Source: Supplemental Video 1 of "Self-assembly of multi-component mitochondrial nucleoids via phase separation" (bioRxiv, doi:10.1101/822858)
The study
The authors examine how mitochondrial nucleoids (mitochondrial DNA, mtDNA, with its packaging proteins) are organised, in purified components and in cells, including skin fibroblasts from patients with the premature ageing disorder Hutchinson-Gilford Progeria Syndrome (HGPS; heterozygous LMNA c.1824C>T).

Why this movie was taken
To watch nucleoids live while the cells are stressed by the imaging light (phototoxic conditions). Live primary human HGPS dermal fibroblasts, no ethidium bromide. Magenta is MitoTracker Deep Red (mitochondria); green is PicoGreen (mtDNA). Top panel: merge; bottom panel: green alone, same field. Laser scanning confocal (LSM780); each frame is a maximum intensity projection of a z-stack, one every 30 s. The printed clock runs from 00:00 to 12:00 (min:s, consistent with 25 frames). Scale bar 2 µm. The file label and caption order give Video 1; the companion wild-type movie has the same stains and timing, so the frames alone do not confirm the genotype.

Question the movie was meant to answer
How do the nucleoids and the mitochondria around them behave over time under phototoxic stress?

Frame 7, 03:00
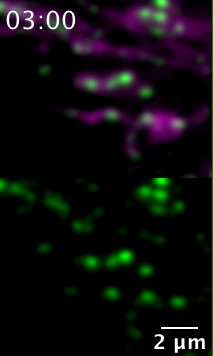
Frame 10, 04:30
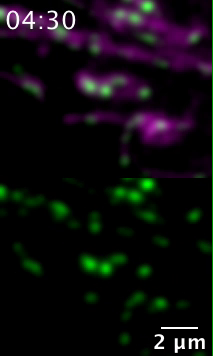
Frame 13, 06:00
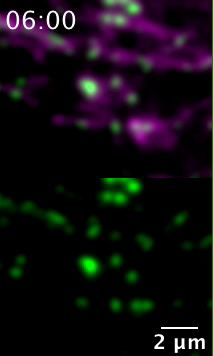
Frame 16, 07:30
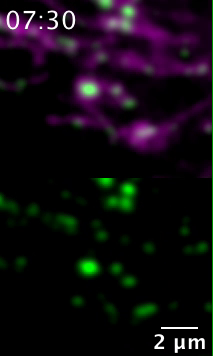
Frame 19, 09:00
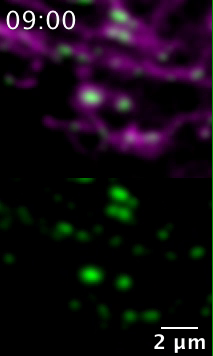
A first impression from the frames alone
Touching nucleoids appear to hand over mtDNA signal without merging. Frames: in the central chain the brightest position moves from the right body (03:00) to the middle one (03:30) and then to the left (04:00-04:30), while the right body becomes the dim member. The upper group repeats this: the brighter left body at 09:00-09:30 gives way to a brighter right body at 10:00-10:30, leaving a faint tail. In both places separate peaks or shoulders remain during the shift. Inference: DNA could flow through a neck from one body to another, as in droplet coarsening. The bodies could also swap places or depth between frames. Partial transfer would be a third outcome of contact, between fusion and separation, and would mix or redistribute genomes without visible fusion.

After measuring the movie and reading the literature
Touching mitochondrial DNA spots trade brightness order
In one mitochondrion, a bright and a dim cluster of mitochondrial DNA exchanged brightness within 30 seconds, and the numbers are explained without any DNA transfer if the clusters passed each other, although the crossing itself was not seen.

The tests that would decide this, fast 3D tracking or labelling one partner, cannot be run on 30 s projections, so mechanism remains inference.

Under imaging stress, nucleoids in a short swollen mitochondrion gather and fuse. The first reader saw brightness jump between touching bodies and proposed DNA flow without fusion.

The jump is seen. In the central chain (1 event), left, middle and right bodies carried 29, 14 and 40 units of green at 02:30 and 30, 38 and 13 at 03:30. It is the only touching-pair reversal in 40 pair-steps of this movie. The upper group (1 event) runs from 41:6 to 4:41 between 09:00 and 11:00 at a roughly steady sum. 'Without merging' fails for the chain: left and middle fused into 58 units by 05:30 while the dim body stayed at 12, which also shows that the fit detects a gain.

Transfer is not needed. The values are the same set in a new order, and fixed-content bodies with exchanged positions fit frame 8 at rms 5.3 against 23.9 unswapped. Bright and dim were one overlapped body at 00:00-01:00; their total stayed near 50, the dim one appearing left at 01:30 and right at 03:30. Hence passing or overlap in projection, about 60%. Against it, passing needs 0.8-0.9 µm, more than any step counted for isolated bodies; the lobes otherwise barely move; and frames 9-10 need a second swap or an early gain. Exchange of nucleoid-sized units stays open (20%), DNA flow is less likely (10%), since it must stop at mirrored values. The paper's immobile mtDNA in droplets is in vitro.

No repeat was confirmed in 5 other movies. Touching pairs reversed in 9 of 289 pair-steps over four movies, separated pairs in 39 of 4080, an excess that all explanations predict. In Video 8, one bleached nucleoid kept its colour until fusion.

Figure 1H-I shows this chain with panels matching frames 4 and 8, skipping the exchange. Its arrows pair left with dim and bright with far right. Constant content would then give bodies of about 45 and 50; the final ones are about 50 and 20, as left+bright and dim+far right predict. Fusion stands; in this one chain the labelled pairing is doubtful unless signal was transferred.

Frequent attachment and detachment of nucleoids is known in HeLa (PMC5595809). New here is only the signal bookkeeping in one stressed chain and its conflict with the arrows.

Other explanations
1. Reassortment of unresolved nucleoid units: a bright cluster sends one large unit to the dim neighbour and leaves one behind; about 20%. For: dim and isolated bodies are 12-16 units, bright 31-40; upper lobe elongated; the 9-12 unit shift at frames 8-9 is about one unit. Against: the unit left behind must equal the old dim body. Untested.
2. DNA flow through a neck; about 10%. For: sum conserved, lobes nearly stationary, frame 9 shift in overlapping lobes. Against: about 25 of 40 units would cross in one step and then stop at the old dim value, steady for 3 min. The paper finds mtDNA immobile in TFAM-mtDNA droplets in vitro, which is indirect evidence for cells.
3. Depth, focus or display effect; about 10%. For: projections, clipped background, sum dip at frame 7, magenta step at frame 20. Against: the left and isolated right bodies do not change in step with the reversal.

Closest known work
Nearest opened: PMC5595809 (passages): live HeLa nucleoids in one mitochondrion attach, move together and detach, about 2 times per nucleoid in 2 min, imaged about every 5 s. Same: contact and separation without fusion, fast enough to be hidden in 30 s frames. Different: unstressed HeLa, SYBR Green; no brightness exchange in the passages read. Left as new: the per-body signal bookkeeping in one stressed chain, and its conflict with the Figure 1I arrows.
PMC7993880 (passages): clustered nucleoids in swollen A549 mitochondria remain discrete and are not seen to fuse; no contact exchange.
Not opened, search openings only: PMC10082775 (several mtDNA copies per HeLa nucleoid) and PMC13627768 (pearling review). Cybrid studies of nucleoid exchange did not appear in the searches.

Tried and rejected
Reversal counts as a test of mechanism: not used. Touching pairs reverse about three times as often as separated ones pooled (9/289 against 39/4080), but every rival predicts that and most candidates were not inspected.
Sum conservation as a test of transfer: rejected, swapping conserves it too.
Saturation: rejected, 0-5 clipped px in frames 7-10.
Peak movement as proof of swapping: rejected, it depends on the labels assumed.
Upper three-body fit: configurations and fluxes were chosen after seeing the free fits, so it shows sufficiency only.
Watershed for single touching bodies: rejected, unstable (46.5/3.1 at frame 8); used for pair totals only.

